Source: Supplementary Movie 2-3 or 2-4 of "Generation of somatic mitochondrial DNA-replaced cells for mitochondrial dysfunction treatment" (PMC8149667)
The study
The authors lower the amount of a cell's own mitochondrial DNA, then incubate the cells with mitochondria isolated from other cells, and test whether the donor mitochondrial DNA can replace the original.

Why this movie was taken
It belongs to a four-movie set on C2C12 cells (a mouse myoblast line) overexpressing PARKIN, a mitophagy protein. Antimycin A plus oligomycin (A/O) is used to remove their mitochondrial DNA (ρ0 cells). The set compares A/O-treated and untreated cells, with or without isolated DsRed2-marked (red) mitochondria. This should be a control without added mitochondria; whether the cells had A/O (2-3) or not (2-4) is unsure. Single panel, phase-type image with an overall reddish tint, which need not be DsRed2 signal. Printed clock: 0 to 38 h over 77 frames, 30 min apart. Scale bar 250 µm.

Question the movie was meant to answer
How do these cells look, move and change in number over time when no outside mitochondria are added?

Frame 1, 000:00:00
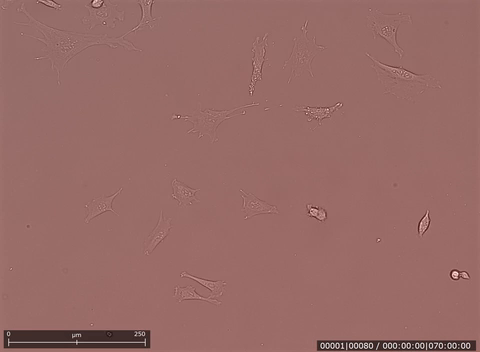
These are C2C12 mouse myoblasts, which normally crawl on actin-rich lamellipodia, divide when well fed and sparse, and fuse into myotubes once crowded and starved of serum. Here they also overexpress PARKIN, a ubiquitin ligase that tags depolarised mitochondria for autophagy. Antimycin A blocks respiratory complex III and oligomycin blocks ATP synthase, so together they can trigger PARKIN-driven mitophagy, removing mitochondria along with their DNA. Cells stripped this way must rely largely on glycolysis, and in other ρ0 lines growth usually needs supplements such as uridine and pyruvate. With no donor mitochondria added, the movie probes how the cells move, survive and multiply on their own.

At the start, about twenty cells sit far apart, leaving ample room to migrate and divide and too few contacts for fusion. Most are adherent and thinly spread, with pointed protrusions and nuclei showing nucleoli. They vary widely: one cell extends over roughly 200 µm, while others span about 50 µm. Two elongated cells are strongly granular with ragged edges, possibly from vacuoles, stress or retraction. A few compact, refractile cells could be dividing, poorly attached or dying. Phase contrast shows neither mitochondria nor their DNA clearly, so this frame cannot settle whether A/O was given.

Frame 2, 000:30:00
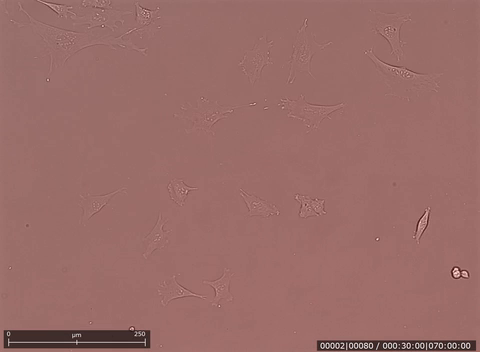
Several retracted cells are re-spreading, rebuilding their grip on the substrate. The compact two-lobed body near the middle of the field has flattened into two abutting cells with a seam between them, probably daughters re-attaching after a division that ended before filming. Two cells that happened to adhere side by side would look similar. Re-spreading would require actin-driven protrusion and new integrin adhesions, so these cells still have enough ATP for it, though glycolysis alone could supply that.

The two granular, ragged cells noted earlier have also thinned and broadened, so their texture more likely reflected temporary retraction than lasting vacuolation or death. Recovery from handling or cooling before imaging is one possible cause. The touching pair low in the field has pulled into a new arrangement, showing active motility. The far-side refractile pair stays rounded, and the nearby spindle cell remains narrow. None of this distinguishes A/O-treated from untreated cells.

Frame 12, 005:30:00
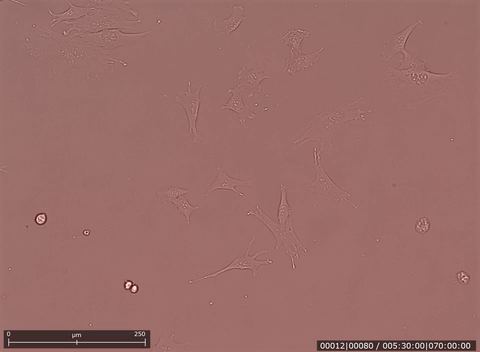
The myoblasts are cycling. About eight spread cells withdraw their protrusions, round up and split into paired daughters, the first two cleaving at 2.5 h and most of the rest between 3.5 and 5 h. Mitotic rounding comes from cortical actomyosin tension, raised internal pressure and loosened adhesions, which give the spindle room. Here rounding to re-spreading takes only about 1–2 h. Near the lower left, one refractile pair has just separated, and a lone round cell carries an internal bar, probably a metaphase plate. The clustering may reflect partial synchrony after plating, or chance.

Two cells instead fail. The far-side refractile pair rounds into one body and then turns lumpy by 3 h; the nearby spindle cell rounds and follows by 3.5 h. Neither re-spreads, so both are probably dying, and the earlier suggestion that such compact cells might be dividing does not fit these.

Divisions outnumber deaths, so the population is growing. That leans toward untreated cells, but supplemented ρ0 cells can also divide.

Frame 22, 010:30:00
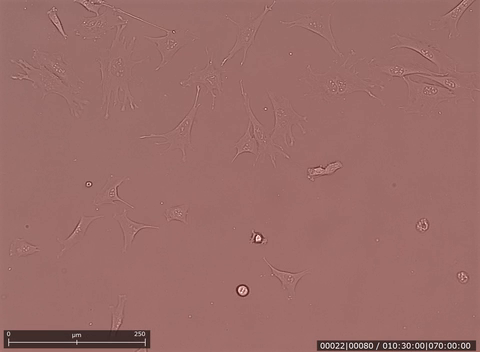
The myoblasts keep cycling: attached cells have risen from about twenty at the start to roughly thirty, though some cross the field's edges. The round cell with the internal bar became two spreading daughters within an hour, supporting the metaphase reading. Right of centre, another cell is spread at 9 h, round at 9.5 h and a re-spreading pair by 10.5 h. Below it, a cell still tapered at 9.5 h is a tight doublet at 10 h, and by 10.5 h one daughter is flattening under its still-round sister. A further cell is now round with an internal bar, probably in metaphase.

Large cells divide too. The very broad cell at the upper left is spread at 7 h, pear-shaped with a trailing tuft at 7.5 h, a blebbing doublet at 8 h and two broad daughters by 8.5 h. The two-nucleus cell near the far side is a sphere at 6.5 h and two-lobed by 7 h. A thin neighbour lies flat against it throughout, so the three cells there by 8 h are most simply that neighbour and two daughters, not a multipolar division. Earlier failed cytokinesis could explain its paired nuclei; fusion seems less likely in a proliferating culture.

The two failed cells stay lumpy and immobile, supporting death. Sustained division leans further toward untreated cells, without excluding supplemented ρ0 cells.

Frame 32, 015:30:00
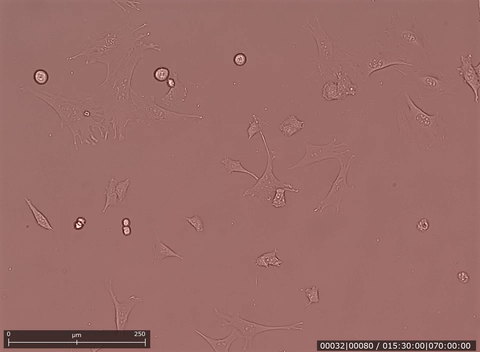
The myoblasts keep proliferating, and a new burst of mitoses begins near 15 h. About forty attached or rounded cells are now in view, roughly twice the starting number, although some cross the edges. That pace is close to the doubling time usually seen in healthy C2C12 cultures.

The barred round cell has become two flattened daughters by 11.5 h, confirming metaphase, and the unevenly re-spreading pair beside it is two spread cells by 12 h. Another cell rounds with a long process still attached at 14 h and is two-lobed by 14.5 h, so cleavage can be quick once rounding is complete. At 15.5 h three cells are single spheres and two are tight doublets, probably in mitosis and late cytokinesis respectively, though death cannot yet be excluded. One doublet replaces a cell that was elongated an hour earlier. Near the upper-left cluster, a doublet from 15 h re-spreads unequally, one daughter flat and its sister still a small sphere.

The two failed cells remain inert. Such growth further favours untreated cells, but their mitochondrial DNA remains unseen.

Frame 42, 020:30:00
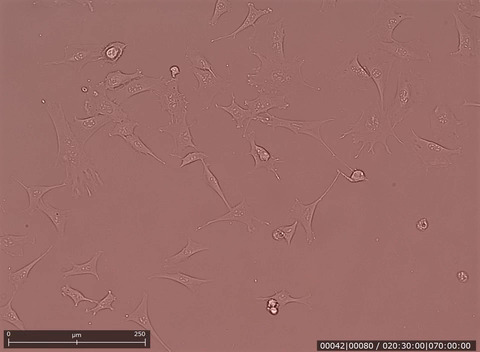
The mitotic burst runs to completion and the myoblast population keeps expanding, to about fifty attached or rounding cells. All three single spheres from 15.5 h are paired, flattening daughters by 16.5 h, and the doublets also give way to spread cells, confirming mitosis rather than death.

Even the broad, flat cells in the upper-left cluster divide, though not always cleanly. A very large one, spread at 18 h, is a pear-shaped body with an internal bar at 18.5 h and a refractile doublet at 19 h; both daughters are flat by 20.5 h. Its neighbour is a doublet at 18.5 h, one contracted, lobed body at 19 h and a single broad cell at 19.5 h. Its furrow may have regressed, which would leave two nuclei in one cell, though overlapping daughters remain possible.

One cell below centre domes up from 16.5 h, then from 20 h loses its refractile rim and turns lumpy like the two failed cells, so it is probably dying. By contrast, the small sphere left by the 15 h division stays round to 20.5 h but now puts out a protrusion, suggesting delayed re-attachment. Daughters touch end to end, but no fusion is evident. Continued growth favours untreated cells without proving it.

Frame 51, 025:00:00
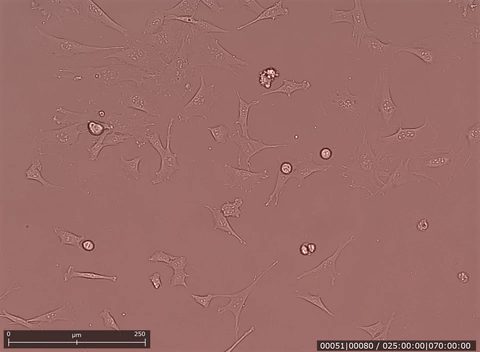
The myoblasts keep cycling, reaching roughly sixty attached or rounded cells, about three times the starting number. Two spindle cells in the left-hand cluster show the usual pace: spread at 22.5 h, round by 23 h, cleaving at 23.5 h and replaced by flattening daughters at 24 h.

Beside them a very broad, fringed cell, still spread at 21 h with two nuclei, rounds on a retraction stalk by 21.5 h and splits by 22.5 h. Its daughters stay rounded and joined by a beaded bridge through 24.5 h, but at 25 h only one refractile body is seen where the pair was. The bridge may have regressed into one cell; trapped chromatin is a possible cause that phase contrast cannot test.

A cell right of centre rounds at 22.5 h and stays spherical, suggesting mitotic delay or early failure. The small sphere from the 15 h division re-spreads by 21.5 h, so a daughter can take about 6 h to re-attach. The dying domed cell has shrunk to a lump carried by a spindle neighbour. An oval sphere further up at 24.5 h is a blebbing knot at 25 h, perhaps leaving mitosis. The two failed cells remain inert, no myotubes are evident, and growth still favours untreated cells.

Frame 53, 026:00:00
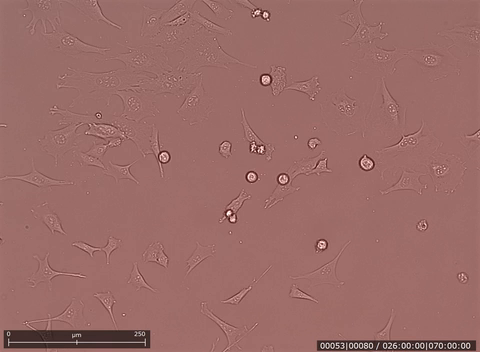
The myoblasts enter another cluster of divisions. The sphere with an internal bar at lower left has cleaved by 25.5 h and is two flattened, still-touching daughters by 26 h, as expected once anaphase starts and integrin adhesions re-form. A second sphere right of centre, first round at 25 h, cleaves by 25.5 h, and its products move apart. Several spread or spindle-shaped cells become spheres or doublets between 25.5 and 26 h. A very broad one, right of centre, rounds into a body about 30 µm across, larger than its neighbours, perhaps because it is polyploid.

Two earlier doubts ease. The slow body in the left cluster is one spread cell by 25.5 h and still one at 26 h, so the bridged pair has not died and has probably re-merged through failed cytokinesis. The blebbing body further up gives one flat cell beside a sphere, consistent with unequal re-spreading of daughters.

The other sphere right of centre, round since 22.5 h, remains uncleaved on its spread neighbour, so mitotic delay or failure remains likely. A newly blebbing doublet near the centre could be dividing or dying. The two failed cells stay inert.

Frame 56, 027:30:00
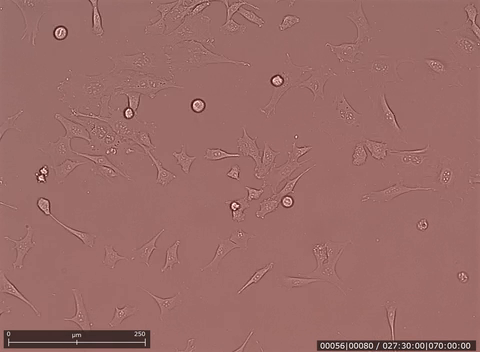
The mitotic wave from 26 h mostly completes, while new cells enter division. The sphere on the left-hand spindle cell cleaves by 26.5 h and has given two spread daughters by 27 h. The large sphere right of centre passes through a blebbing, lobed stage and becomes two re-spreading cells. The central blebbing doublet also flattens, so it was dividing; such blebbing probably reflects cortical contraction as cells leave mitosis.

Entry can be fast: a broad cell near the left cluster is spread at 26 h, spherical at 26.5 h and cleaved by 27 h, then one daughter flattens before the other. Two more cells, spread at 27 h, are spheres at 27.5 h, one with a bar suggesting a metaphase plate.

Where the bridged pair re-merged in the left cluster, two nuclei lie side by side by 27.5 h, supporting a binucleate cell, though neighbours overlap it. Two spheres stay round and uncleaved. The upper one lies on the flat cell that appeared with it at 25.5 h, so it is probably a sister still waiting to re-spread. The lower one has now been round for about 5 h, favouring arrest or failed attachment. The two failed cells remain inert, and sustained division still favours untreated cells.

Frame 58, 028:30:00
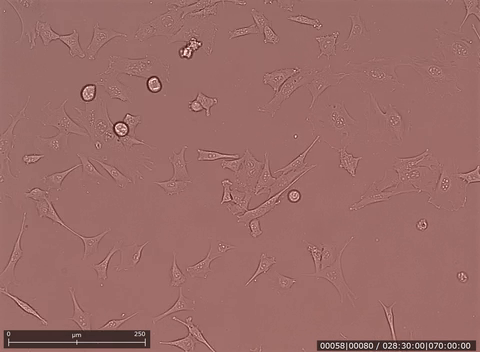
The myoblasts carry the mitotic wave forward, with one set of cells finishing while another enters. The barred sphere near the upper left cleaves by 28 h and has two spread daughters by 28.5 h, confirming metaphase. Its counterpart right of the left-hand cluster also cleaves by 28 h, but one daughter flattens ahead of the other.

The broad cell with a long process above the cluster is spread at 27.5 h, nearly spherical at 28 h and a blebbing, two-lobed body at 28.5 h. It could be cleaving, or blebbing hard before rounding is complete. In the cluster itself, three spread cells become spheres by 28.5 h, one with a central dense figure that may be aligned chromosomes. Neighbours rounding together could be sisters sharing a cycle phase.

The upper sphere on a spread neighbour blebs at 28 h, then flattens by 28.5 h, so one daughter re-spread about 3 h after its sister. The lower sphere remains round and uncleaved after about 6 h. The two failed cells stay inert, and treatment status remains unproven.

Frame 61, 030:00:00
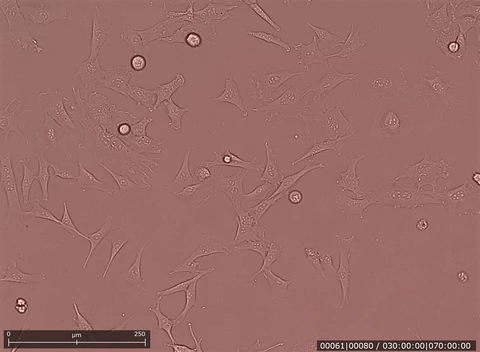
The mitotic wave continues, with the cluster's three spheres all cleaving or dividing by 29 h, which confirms them as mitotic. Two pairs of daughters are spread by 30 h. The third pair behaves unequally: a single sphere stays on flattened neighbours, so its sister has probably spread first. Nearby, an already divided pair pulls apart, stretching its connection by 29 h and separating by 29.5 h, as migrating daughters do around abscission.

The two-lobed body from 28.5 h is one sphere by 29 h and stays whole to 30 h. Either its furrow regressed, or it was blebbing violently before settling into mitosis. Another broad cell, nearer the cluster, rounds within 30 min, and a cell at lower left retracts, then becomes multilobed.

Near the centre, a spindle cell rounds at 29 h and is a small doublet by 29.5 h; at 30 h one daughter is flat while its sister is still a small sphere, so it is dividing. The lone sphere round since 22.5 h persists uncleaved, favouring arrest or death, and the two failed cells remain inert.

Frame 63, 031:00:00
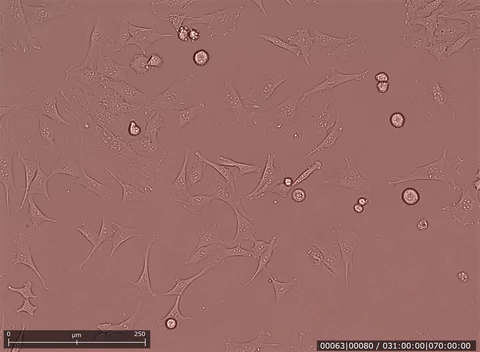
The division wave intensifies. The broad cell that rounded above the left-hand cluster at 30 h cleaves amid strong blebbing by 30.5 h, then flattens into two abutting daughters by 31 h. Further up, two spheres sit together at 30.5 h: one has just rounded, and the other is probably the cell that was two-lobed at 28.5 h. At 31 h one is a blebbing doublet while the other, drifting away, stays whole, so these are two separate mitoses, and which is which is uncertain. The multilobed cell at lower left also resolves into two spread daughters.

On the right, one flat cell rounds by 30.5 h and cleaves by 31 h. A very broad neighbour retracts into a sphere about 35 µm across, possibly polyploid. A smaller spindle cell becomes two small bodies within 30 min, which could be rapid division or early death.

Near the centre, both daughters of the small doublet are spread by 31 h, and a second small doublet at 30.5 h follows, one daughter still round at 31 h. The lone uncleaved sphere persists, and the two failed cells remain inert.

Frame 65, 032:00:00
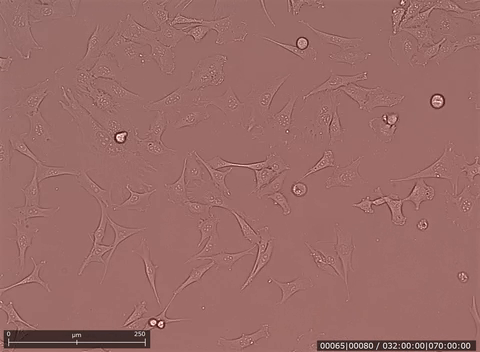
The wave's dividing myoblasts now mostly re-spread, while others enter mitosis. The very large sphere on the right splits into two unequally spread bodies by 31.5 h, and both are flat by 32 h, so a possibly polyploid size did not block cytokinesis. The two small bodies beside it spread as well, favouring rapid division over death. The smaller sphere above them cleaves by 32 h, with one daughter flattening first.

A broad cell to its right is flat at 31.5 h, but by 32 h it is spherical with a central bar, probably a metaphase plate. Rounding and chromosome alignment can therefore fit within about 30 min.

The sphere above the left-hand cluster is different: whole at 31.5 h, it appears as one broad cell at 32 h. Mitotic slippage or failed cytokinesis could do this, especially if it is the cell that was two-lobed at 28.5 h, although a brief cleavage with overlapping daughters remains possible. The cluster's refractile body stays unspread, suggesting delayed attachment or death. The lone sphere, round for about 9 h without cleaving, has just lost its refractile rim and its contents have clumped to one side, so it is probably dying. Both failed cells persist.

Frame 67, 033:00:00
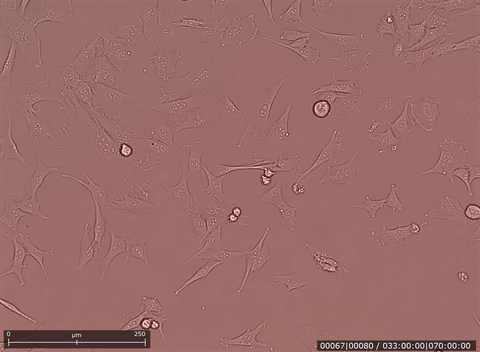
The wave produces fast divisions, two likely failed ones and a probable death. Two compact spheres near the centre, absent at 32 h, are present at 32.5 h and doublets by 33 h. The smaller sphere higher up also cleaves amid blebbing and gives two spread daughters. On the right, two broad cells still flat at 32.5 h, one with conspicuous nucleoli, are spheres by 33 h; the larger is about 35 µm across, so perhaps another polyploid cell.

The broad cell that re-spread whole above the left-hand cluster now shows two nuclei end to end within one outline, which favours failed cytokinesis over slippage. On the right, the barred metaphase sphere likewise becomes one ragged, flattening body by 32.5 h and one broad cell by 33 h. Failed cytokinesis or mitotic slippage could explain this, though overlapping daughters or a brief missed cleavage remain possible.

The lone sphere shrinks and turns lumpy by 32.5 h, confirming death after about 9.5 h of rounding; mitotic arrest or failed attachment could each have led to it. One already-failed cell shifts toward a myoblast that has reached it, so it is probably dragged passively. The left cluster's refractile body remains unspread.

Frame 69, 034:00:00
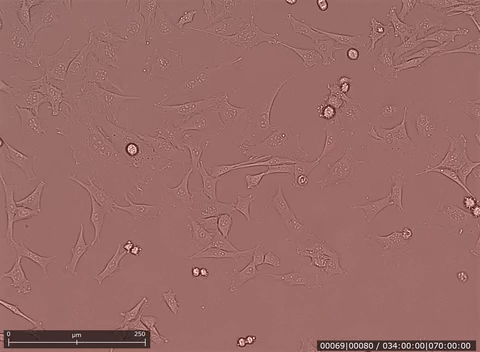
The wave keeps cycling, and both large spheres flagged at 33 h divide. The upper one elongates by 33.5 h with dense figures apart inside it, probably anaphase chromosomes. By 34 h one daughter is flattening while the other still blebs. The sphere at the right edge shows parallel bars at 33.5 h, consistent with metaphase or early anaphase, and is a blebbing doublet by 34 h. A large, possibly polyploid size therefore blocked neither division.

Smaller myoblasts move faster: two, at lower left and near the bottom, are flat at 33.5 h but tight doublets by 34 h. Both central doublets have re-spread.

The broad cell that seemed to fail division now shows two abutting nuclear profiles. This favours failed cytokinesis over slippage, though a lobed nucleus or overlapping daughters could look similar.

The left cluster's body remains unspread but is smoothly round, which weakens the case for death. The shrunken, lumpy body moves with its spread neighbour, still favouring death.

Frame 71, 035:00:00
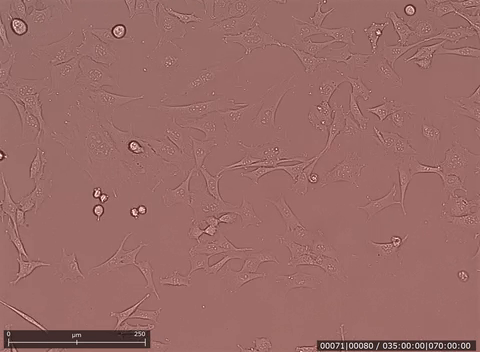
The wave spreads through neighbouring myoblasts almost together: three touching spindle cells at lower left are still stretched out at 34.5 h, but by 35 h two are tight doublets and the third is a sphere on a short residual stalk. Rounding and cleavage thus fit within about 30 min. Such synchrony suggests related cells sharing a cycle phase, though lineage was not followed and chance is possible.

In the crowded centre, a sphere and a doublet formed by 34.5 h are already four small, re-spreading bodies. The lower-left, bottom and right-edge doublets from 34 h also spread, so even the large right-edge cell completes division. Two broad cells at upper left become spheres by 35 h, one over 30 µm across, probably entering mitosis.

The left cluster's round body, unspread since its sister flattened near 29.5 h, again puts out a short protrusion, as it did from 31 to 32.5 h before drawing it back. Repeated protrusion without spreading argues that it is alive but not attaching. The shrunken, lumpy body and the two failed cells remain unspread. Vigorous division still favours untreated cells without proving it.

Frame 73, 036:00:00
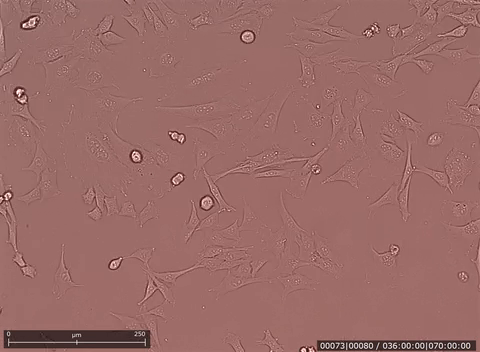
The lower-left trio completes division almost in step: by 36 h its two doublets and stalked sphere have become about six small, abutting, flattened daughters. That confirms three mitoses and fits related cells sharing a cycle phase, though lineage remains untracked. Both upper-left spheres become blebbing, two-lobed bodies by 35.5 h. The smaller gives two spread daughters by 36 h, while the larger has drawn back into one compact, lumpy body, so it is either slow to re-spread or its furrow is regressing.

Entry continues: a flat myoblast in the far-left group becomes a tight doublet within 30 min, and new spheres and doublets appear between the left-hand cluster and the centre. At upper right, a retracting cell rounds by 35.5 h, then becomes a knot of blebs. Mitotic exit or apoptosis could explain it, and re-spreading would decide.

The left cluster's round body has withdrawn its protrusion again without spreading, so prolonged arrest or poor attachment remains possible. The shrunken body and two failed cells stay unspread.

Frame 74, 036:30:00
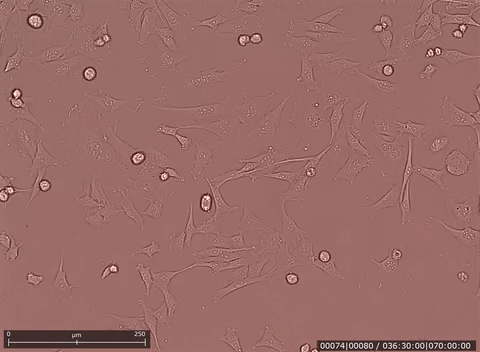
The myoblast population is in a dense stretch of mitoses, with cells at every stage at once. Two flat cells on the left, one of them broad, become spheres within 30 min, and more spheres appear right of and below the centre. The sphere near the top cleaves into a doublet. The one below the left-hand cluster elongates with dense figures toward its ends, probably separated chromosomes in anaphase. The doublet above that cluster has already re-spread. At far right, a large granular cell draws in to a domed disc about 45 µm across, perhaps starting to round.

The upper-right knot of blebs is now two small bodies beside a spread neighbour, favouring mitotic exit over apoptosis. The lumpy body near the upper-left corner is one smooth sphere. It was already round at 35 h before it became two-lobed, so a regressed furrow now explains it better than blebbing while rounding, although an overlapping neighbour that has just rounded could mislead.

The left cluster's round body, the shrunken body and both failed cells remain unspread.

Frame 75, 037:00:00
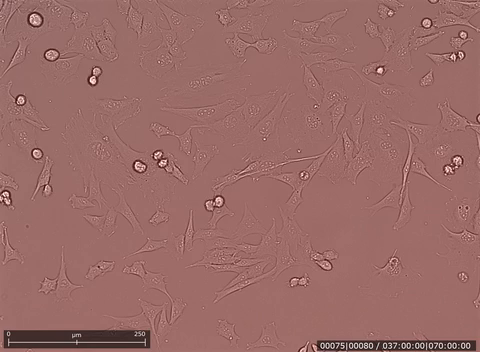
The myoblasts move through division in rapid succession. The elongated cell below the left-hand cluster is now a doublet, confirming anaphase, and spheres at the upper left and below the centre also cleave, the latter with blebbing. The near-top pair has re-spread into two flattened daughters still joined by a narrow strand, probably an intercellular bridge awaiting abscission as they crawl apart. The far-left doublet re-spreads unequally, one daughter still round.

At far right, the large granular disc becomes two blebbing bodies within 30 min, so its drawing-in was probably mitotic rounding; apoptosis is possible until they re-spread. The large sphere near the upper-left corner stays whole and smooth, as a cell with a regressed furrow or a prolonged mitosis might.

In the left cluster a flat cell becomes a refractile doublet beside the long-unspread body, which stays a separate sphere. At lower right, the myoblast that has carried one of the failed cells since 32.5 h contracts around it into a ragged, granular star, which could be stress, early rounding or an attempt to take it up. The shrunken body stays rounded.

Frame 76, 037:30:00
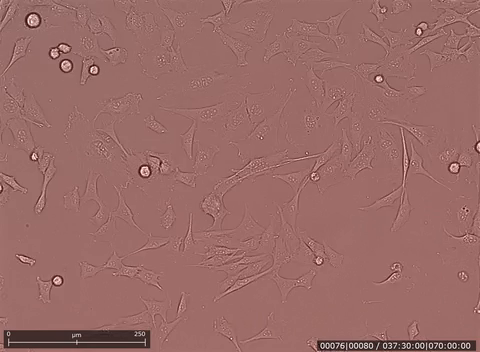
The division wave continues: the sphere at upper left cleaves, and the broad flat cell beside it rounds into a sphere within 30 min. The nearby doublet re-spreads unevenly, with one daughter flat and the other still round. Another elongated cell at lower left also rounds up.

At far right, the large granular cell's two blebbing bodies become a re-spreading cell beside a sphere, favouring division over apoptosis. The near-top daughters have crawled apart with no strand visible, so abscission has probably occurred. The left cluster's refractile doublet flattens, while the long-unspread sphere beside it stays whole, now about 8 h after its sister spread.

The doublet below that cluster now looks like one domed, granular body, perhaps overlapping daughters or a regressed furrow. The lower-right ragged star has narrowed to a tapered cell beside the old failed body it was carrying, so it has neither divided nor taken the body up. The large upper-left sphere remains uncleaved, and the shrunken body stays rounded.

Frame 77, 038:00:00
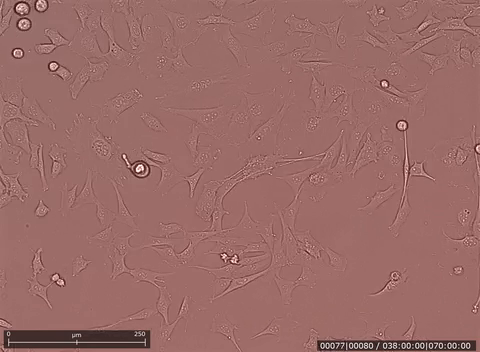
The myoblasts are still dividing and show no sign of leaving the cycle. The upper-left sphere gives one flattened daughter beside one still round, while a spindle cell nearby becomes a new sphere. The lower-left sphere cleaves, and the far-right sphere beside its re-spreading sister is replaced by flat cells, supporting division over apoptosis. Several spheres crowd the upper-left edge, so I cannot tell whether the large one there divided or drifted. The domed body below the left cluster flattens as one broad cell, favouring a regressed furrow.

Right of centre, a broad cell becomes a sphere at the tip of a stretched spindle neighbour, which has its own nucleus. In the left cluster, the broad cell under the long-unspread sphere rounds up around it, leaving a knobbed retraction stalk: a body about 17 µm across now lies within an outline about 34 µm across, either resting on it or engulfed. In human epithelial cells, mitotic rounding can drive such cell-in-cell entry [PMC5505699]. The shrunken dead body is no longer a discrete sphere.

Without donor mitochondria, these cells multiply several-fold over 38 h with few deaths and no evident myotubes. The companion movie without donor mitochondria shows no net growth, which strongly favours untreated cells here, although mitochondrial DNA remains unseen.

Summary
C2C12 myoblasts grow by coupling the cell cycle to adhesion. A spread cell withdraws, rounds under cortical tension, divides, and its daughters rebuild adhesions and crawl apart. About twenty sparse cells re-spread within the first 30 min, and about eight divide between 2.5 and 5.5 h. The population reaches about forty by 15.5 h, fifty by 20.5 h and sixty by 25 h. Overlapping mitoses from 26 h, densest near 36.5 h, leave more than one hundred cells, by rough count, at 38 h. Edge crossing makes all counts approximate.

Rounding to re-spreading usually takes 1–2 h, and some cells round and cleave within 30 min. Some daughters re-attach late, one about 6 h after cleavage. Blebbing bodies mostly proved to be mitotic. At least four cells probably died: two that rounded and turned lumpy by 3.5 h, a domed cell near 20 h, and a sphere that stayed round for about 9.5 h before collapsing at 32–32.5 h. Despite crowding, no myotubes are evident, as expected of proliferating rather than differentiating myoblasts. Mitochondria and their DNA cannot be assessed in these unlabelled images.

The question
Without added mitochondria, these cells are spread or spindle-shaped, vary greatly in size, crawl actively and increase roughly five- to sixfold, doubling in about 15 h on average. Deaths are few. The movie answers clearly how they look and move, and partly how fast they grow, because cells cross the edges and were not tracked. The frames at 0, 20.5, 30, 35 and 38 h show the expansion. These are very probably the untreated cells (2-4). In the companion movie without donor mitochondria, about a dozen to fifteen elongated or broad cells show no net growth over the same 38 h, with only one or two rounded at any time, as expected after A/O. The file series also opens with the first movie set, which places the supplementary PDF last and makes this file 2-4. Mitochondrial DNA measurements would still be needed to show what the cells contain.

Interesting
Very large cells usually divide, but several appear to fail. A doublet at 18.5 h becomes one broad cell by 19.5 h; a two-nucleus cell splits by 22.5 h, stays bridged to 24.5 h and is one cell by 25.5 h; and two spheres re-spread whole near 32–33 h, each then showing two abutting nuclei. Failed cytokinesis would produce binucleate, polyploid cells, which could explain the culture's size range. Confidence is moderate to high for the pair near 32–33 h, moderate for the others and low for polyploidy. Labelled histone and membrane imaging, plus DNA-content measurement, would test this.

A daughter from the 29 h division in the left-hand cluster stays round to 38 h, repeatedly putting out and withdrawing a short protrusion, until the broad cell beneath it rounds up around it. This could be a cell resting on a mitotic neighbour or being engulfed. Confidence is high that it stayed unspread and low for engulfment. Confocal imaging of differently labelled cells, with death and lysosome markers, would separate these.

Three touching cells at lower left enter division almost together at 35 h and finish by 36 h. They may be sisters or cousins sharing a cycle phase, or share a local cue. Confidence is high for the timing and low for the cause. FUCCI cell-cycle reporters with lineage tracking, compared against randomly chosen neighbours, would test it.

